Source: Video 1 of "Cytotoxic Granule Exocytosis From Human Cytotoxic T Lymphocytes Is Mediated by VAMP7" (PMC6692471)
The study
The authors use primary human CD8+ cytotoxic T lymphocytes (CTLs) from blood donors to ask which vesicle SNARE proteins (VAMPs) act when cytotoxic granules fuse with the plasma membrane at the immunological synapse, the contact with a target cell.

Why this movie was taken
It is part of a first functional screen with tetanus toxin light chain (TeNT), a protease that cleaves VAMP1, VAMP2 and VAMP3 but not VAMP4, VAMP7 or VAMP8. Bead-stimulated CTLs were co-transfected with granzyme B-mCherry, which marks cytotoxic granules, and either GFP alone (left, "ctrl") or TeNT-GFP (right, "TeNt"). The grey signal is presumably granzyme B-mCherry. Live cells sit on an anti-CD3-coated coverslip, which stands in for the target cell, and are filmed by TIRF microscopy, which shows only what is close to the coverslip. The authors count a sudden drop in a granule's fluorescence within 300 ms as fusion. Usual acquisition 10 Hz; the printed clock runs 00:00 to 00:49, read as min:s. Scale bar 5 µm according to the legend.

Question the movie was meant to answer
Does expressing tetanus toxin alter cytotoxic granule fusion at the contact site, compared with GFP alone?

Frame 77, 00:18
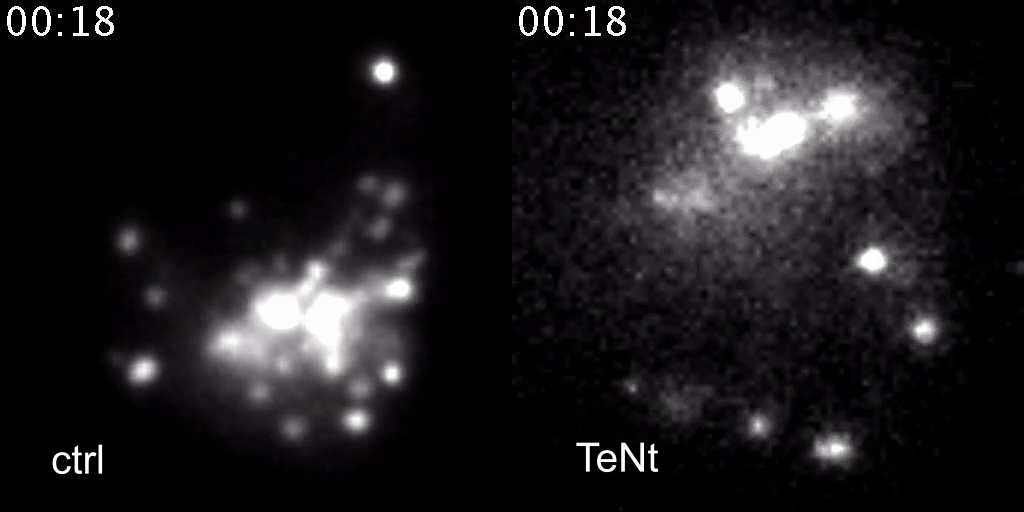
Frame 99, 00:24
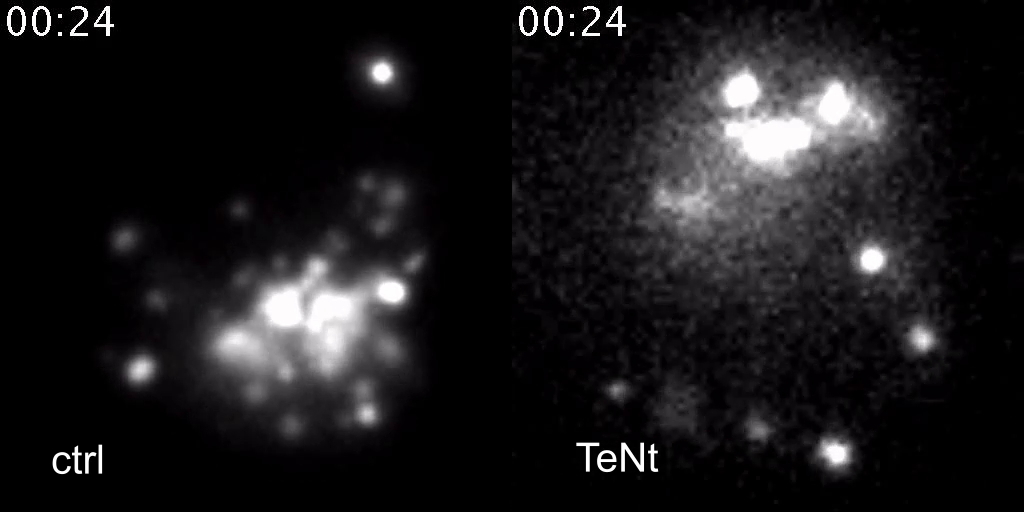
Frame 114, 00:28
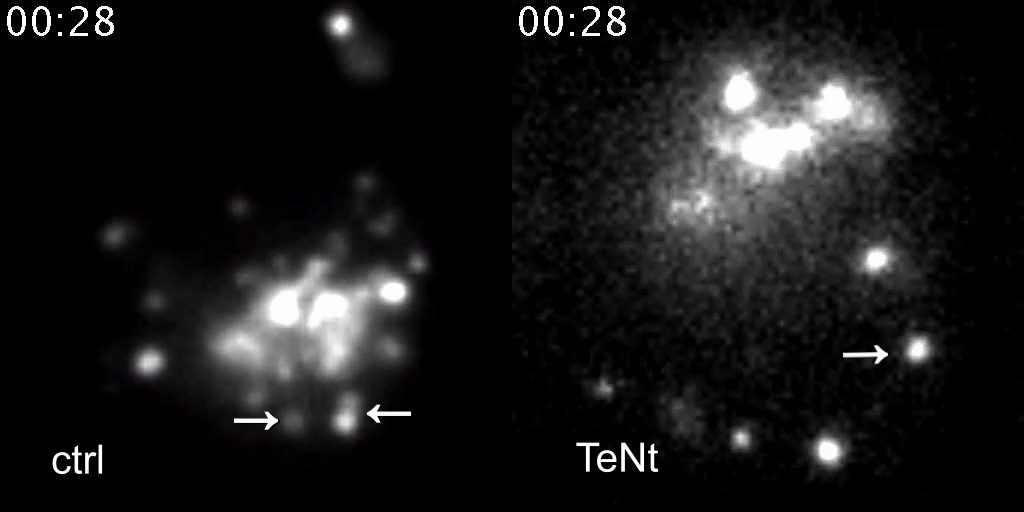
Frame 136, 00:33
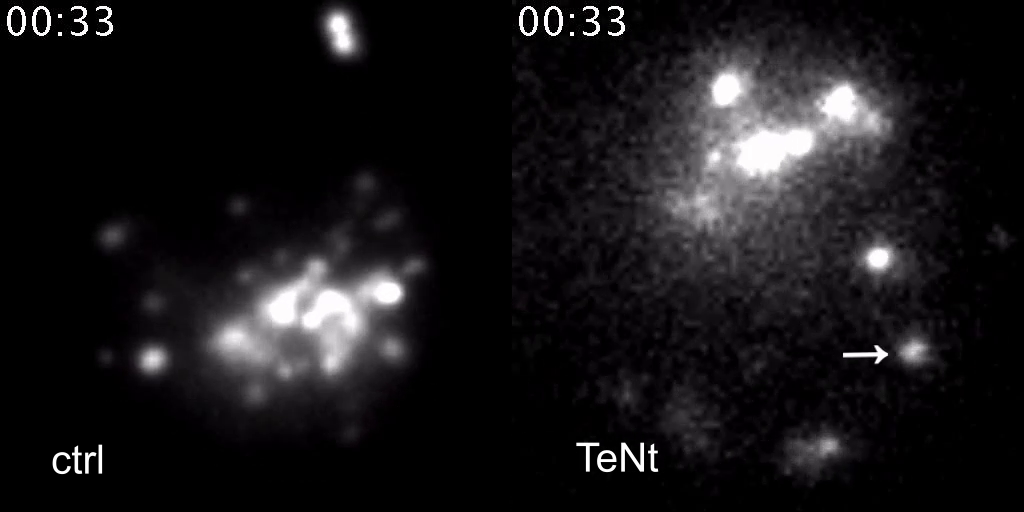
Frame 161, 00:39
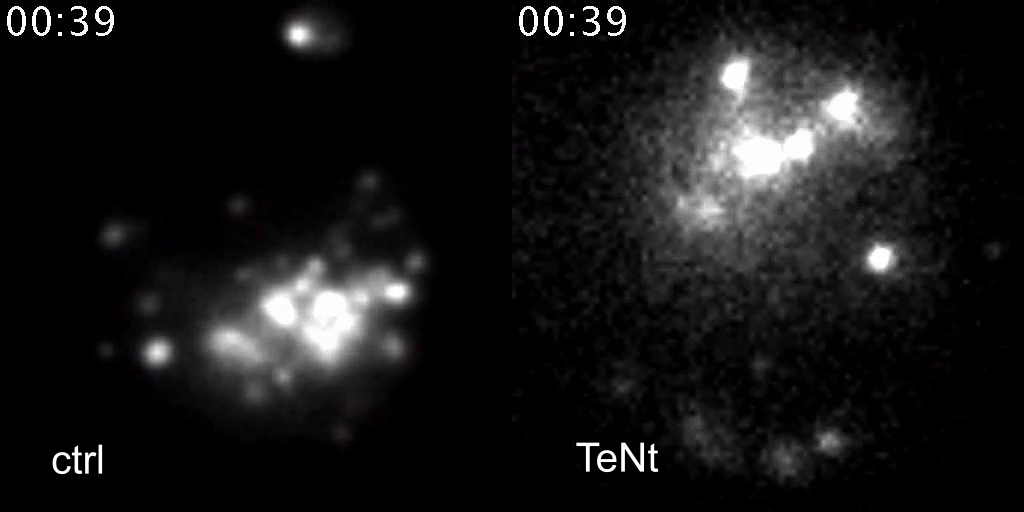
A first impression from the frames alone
Granules dim one after another along one edge, ending at the granule scored as the toxin-cell fusion. In the sheets, the small granule in the middle of the lower edge is clear at 00:28 and nearly gone at 00:29. The brighter lower-edge granule is blurred by 00:31 to 00:32. The arrowed granule farther along dims and is absent at 00:35. The bright granule just above it stays unchanged. One reading (inference) is local lifting or retraction of the contact edge that spreads along the rim. The final step could then be fusion triggered at a changing membrane, or partly retreat. The brief haze in my earlier note favours release, but the shared dimming beforehand weakens this single event as proof that fusion is toxin-resistant. The ordering rests on three granules and could be chance.

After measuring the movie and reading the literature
Rim granules fade together; the last releases
In one toxin-expressing killer T cell, three rim granules fade within a few seconds of each other, more closely than chance predicts, but the granule marked by the authors vanishes later in one step and leaves a spreading haze, as expected if it released its contents.

What cannot be tested comes first: the movie has no membrane or adhesion signal, and my attempt to follow the cell edge from haze was too noisy. Lifting of the contact edge can therefore be neither shown nor excluded.

The fading is real in this one cell. The middle lower granule loses three quarters of its signal, and the bright lower spot and a far-left granule each lose about half, between roughly frames 117 and 136. The arrowed granule dips by 18%, while the neighbour above it does not fade. The order is middle, right, left, so it is not a sweep toward the arrowed granule. That granule's dip begins with the middle one and its disappearance comes about five seconds later. Part of the bright spot's change is two granules separating.

Is the shared timing chance? A shift test says not easily: p is 0.001 to 0.005 for the three granules and smaller with the fourth. This went against my first reading. The test is optimistic, because the granules were chosen for having dimmed. I put shared movement at 45% and independent movement at 55%. The cause is untested.

The final step is different. At frame 141 the arrowed spot is replaced by a haze falling off outward, and the rise around it is more than twice any other in the movie at that site. Figure 1C shows the same granule bright, then haze, then gone. Simple retreat should not create haze, so fusion is about 90% likely for this one granule. Against it: the haze begins one frame early, its summed light matches the granule only roughly, and some distant patches brighten mildly.

The haze rule has limits. Only 2 of 6 arrowed losses measured in Videos 1 and 4 pass it: the toxin cell's one, none of two in the control cell, and one of three in Video 4. An unarrowed Video 4 granule vanished in one frame without haze. None of the three fading rim granules shows haze, which fits movement, but missing haze cannot prove it.

Published work on human T cells with this marker separates a cloud with sudden loss from gradual loss by movement. What remains new is only the shared timing in one cell. The paper's toxin conclusion rests on 40 and 15 cells, so doubt about this granule would not change it. Interest is low. A membrane dye or interference reflection would decide whether the rim lifted.

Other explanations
Shared local lifting or loosening of the rim, about 30%, within the 45% for shared movement. For: the shared-timing p values; 4 of 15 pair correlations beat shifts at 0.03 or less (arrow-middle, bright-left, bright-haze, bystander-left). Against: one of those four involves the bystander that should not share it; the haze spot beside the left granule changes only 11%; no matching background fall between granules.

Lifting that travels along the edge and ends at the arrowed granule, about 7%. Against: order not monotonic, 20-frame gap, neighbour above does not fade.

Independent movement, about 55%. For: similar earlier drops in two of three (bright spot to 0.51, left granule to 0.38), although these include pair separation or tracker choice; 37 dimmings in this cell spread over the movie, a rough count. Against: the shared-timing test.

Arrowed granule only retreats, about 4%. Against: the haze.

Release by the fading granules, about 10%. Against: slow loss and no haze, but the haze test misses 4 of 6 arrowed losses.

Bleaching, focus or display change, about 2%. Against: bystander steady, dark corner unchanged.

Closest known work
PMC4546685 (opened, passages): human CTLs, granzyme B-mCherry, TIRF. It separates fusion (cloud plus single-frame loss) from movement (incremental decrease over several frames), says most fusions show both signs, and suggests membrane dimpling may take a granule out of the field. Same: both event types here. Different: no tetanus toxin in the passages read and no test of neighbours dimming together. Left as new: only the shared timing of three or four rim granules in one cell, cause unknown.

PMC9184626 (opened, passages): integrin-linked forces mark where lytic granules fuse; the passages read show no rim lifting or sequential dimming.

PMC10233144: abstract opening only, not opened.

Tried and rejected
My first reading claimed a haze at three Video 4 granules; tested against each site's own null, 1 of 3 passes (g4), so that claim is withdrawn. My first claim that rim dimmings were simply independent is weakened by the timing test. Edge position from haze: too noisy. Automatic event counts: short tracks and identity switches, rough only. Arrowed track after f141 locks onto the drawn arrow and other spots; Video 4 g2 drifted to a neighbour and was dropped. Two of three Video 4 arrowed granules (g1, g3) lost about a third of their signal in steps beforehand, possibly overlapping neighbours; g4 did not.

